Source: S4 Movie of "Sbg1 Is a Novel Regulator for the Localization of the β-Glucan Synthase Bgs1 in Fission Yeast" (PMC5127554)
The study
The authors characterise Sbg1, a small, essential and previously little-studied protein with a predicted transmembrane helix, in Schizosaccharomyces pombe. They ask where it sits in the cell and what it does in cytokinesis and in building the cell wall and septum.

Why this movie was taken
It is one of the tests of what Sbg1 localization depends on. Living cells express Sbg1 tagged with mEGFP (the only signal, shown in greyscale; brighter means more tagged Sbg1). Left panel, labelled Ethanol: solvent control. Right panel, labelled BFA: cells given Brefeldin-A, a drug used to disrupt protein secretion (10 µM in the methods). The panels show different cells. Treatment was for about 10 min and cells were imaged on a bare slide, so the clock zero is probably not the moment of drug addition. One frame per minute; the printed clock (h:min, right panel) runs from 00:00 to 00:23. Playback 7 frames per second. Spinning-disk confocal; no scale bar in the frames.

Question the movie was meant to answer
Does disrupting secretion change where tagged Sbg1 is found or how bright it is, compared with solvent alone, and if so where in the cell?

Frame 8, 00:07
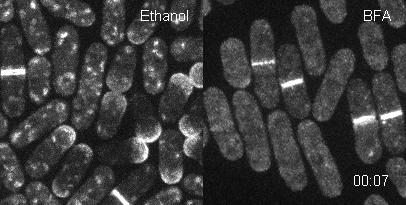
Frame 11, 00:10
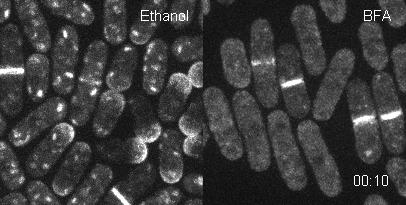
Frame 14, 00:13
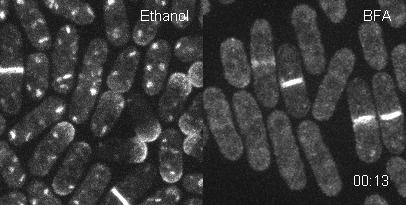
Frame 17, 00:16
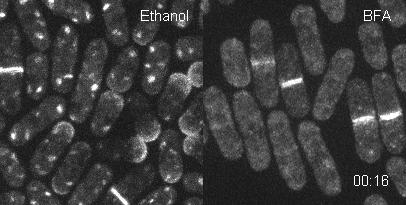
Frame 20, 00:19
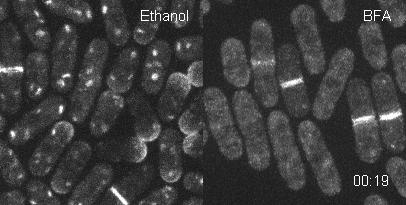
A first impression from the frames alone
Both apparent sister cells gain Sbg1 foci near their far, probably old, ends while their facing caps weaken. Seen: at frame 1 both cells have a broad cap at the facing ends and dim interiors. From frames 7-9 the lower cell gains a spot or short bar near its far end and the upper cell an arc there; by frames 11-14 each has a distinct far-end focus, and foci also appear beside the weakening caps. The mirrored timing suggests redistribution from the division-derived end toward the old end. Established: fission yeast resume growth at the old end after division, and old-end enrichment of Sbg1 just after division has been reported (PMC5066963, cited in my summary). Inference: endocytic recovery and redelivery could link the two pools. The field-wide consolidation happens at the same time and could produce this without any cap-to-tip transfer.

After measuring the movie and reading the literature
Daughter cells gain Sbg1 spots near far ends
In two touching, apparently just-divided yeast cells, spots of the wall-building protein Sbg1 grow brighter just inside the ends facing apart, but most of the fading at their touching ends is bleaching and nothing shows that the spots came from there.

What moved cannot be settled here: no tracer for cap protein, no wall stain, no compartment marker. What is seen is narrower than the finding claims.

When fission yeast divides, the wall-building machinery at the septum is left as two facing caps. Daughters then resume growth at the opposite, old end. The reader saw two ethanol-treated cells gain Sbg1 foci near their far ends while the caps weakened, and proposed that one feeds the other.

The foci are real in both cells. Their peak rises 2.3-2.9-fold under three bleaching references and survives 3-pixel errors in the hand-drawn axes. Faint spots were present at frame 1, and the upper cell leads the lower by a few minutes. The foci sit inside the cell, 10-20% of its length from the tip; no tip cap forms.

The cap weakening is mostly fading. Raw caps drop to 0.40-0.43, the whole field to 0.47. The corrected loss is 18-28% and 11-23%. Cap share falls in all seven capped cells measured, so that is not special to the pair.

Across five apparent daughters, three gain a clear far focus. Cap loss and focus come apart: F-left gains a focus with its cap at 0.92-1.06, while E-low loses cap with only a weak, uncertain focus. Meanwhile, with the pair excluded, puncta across the field become fewer and stronger over the same minutes.

Old-end recovery is ordinary. In S7, three of three wild-type daughters carrying the partner Bgs1 switch caps from new to old end in 20 minutes. Sbg1 at the old end just after division is already reported (PMC5066963), and active Cdc42 at the old end overtakes the new end at 16 minutes (PMC13741952). The source paper's Fig 3B stops at the facing-cap stage and S3C shows stills only.

Best account (about 60%, inferred): secretion returning to the old end, plus merging puncta, plus bleaching. Against it: no far-end cap forms here, two of five daughters lack a robust focus, and foci in five uncapped cells show no preference for poles (14 of 24, p=0.27), so merging alone need not place them at an end. Cap-to-tip transfer is about 15% and untested. What is left as new is small: internal foci under the far end of three cells, before any cap there. Staging and stalling under this mounting would look alike. Limits: few cells, hand-drawn axes, shifting display background, unknown focal depth.

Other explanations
(a) Recovery of cap Sbg1 by endocytosis and redelivery to the far end (the reader's idea): about 15% as main source. For: in 2 of 2 pair cells far share rises as cap share falls, and field-scaled totals stay fairly level (78-83; 80-92). Against: cap loss and far focus come apart both ways. F-left gains a focus with little or no cap loss; E-low loses cap (0.71-0.82, and 12.5% saturated cap pixels at f1 hide more) with only a weak, uncertain focus (1.25x, 1.05-1.65). No tracer; carriers cannot be followed at 1 min.
(b) Puncta merging alone, position by chance: about 20%. For: field-wide timing; no pole preference needed for a spot to fall in the far 30% when a cell has 3-4. Against: far share rises too, in both cells.
(c) Focus or display effect producing the foci: about 5%. Foci last over 10 frames under three references; but stack or plane of S4 is not stated, so slow focus change is not excluded. For the cap fading, bleaching or fading of the field accounts for most.
(d) Ethanol or bare-slide stress stalling Sbg1 in compartments: possible contributor to any of these, untested.

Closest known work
Nearest: PMC5066963 (opened): GFP-Sbg1 enriched at the old end immediately after division, then at both ends. Same protein and place; differs in giving stage-by-stage enrichment, not internal foci growing over minutes. Left as new: only the timing and internal position of these foci, in 3 cells.
PMC13741952 (opened): active Cdc42 moves from division site to old end, overtaking at 16 min. Same switch and timescale; different marker.
PMC3475658 (opened): growth resumes only at old ends, new ends later. Same rule; no Sbg1.
PMC11326927 (opened): Bgs1 needed for endocytosis and membrane traffic; no end-to-end transfer in passages read.
PMC10002279, PMC4489101 (opened): glucan synthases at growing poles and septum; no transfer in passages read.
PMC5106388, PMC3386988 (abstracts only): stress control of tip polarity; exocyst at poles.

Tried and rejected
Raw cap loss as evidence of transfer: rejected; eight cap regions fall to 0.21-0.56 and the field to 0.47. Falling cap share as a mark of the pair: rejected, it falls in 7 of 7 capped cells. Far-tip membrane recruitment: no sustained rise. My earlier claim that all 5 uncapped cells have pole-near foci: withdrawn as evidence, since 14 of 24 foci is chance level. Worry that saturation hid cap loss in F-left: only 1.3% of its cap pixels at f1, so a small effect. E-up far peak (2.2-2.6x) is not robust to axis jitter (1.57x, 0.73-2.04). S5 is too short. Repeated frames: none found, frame differences 12-23.

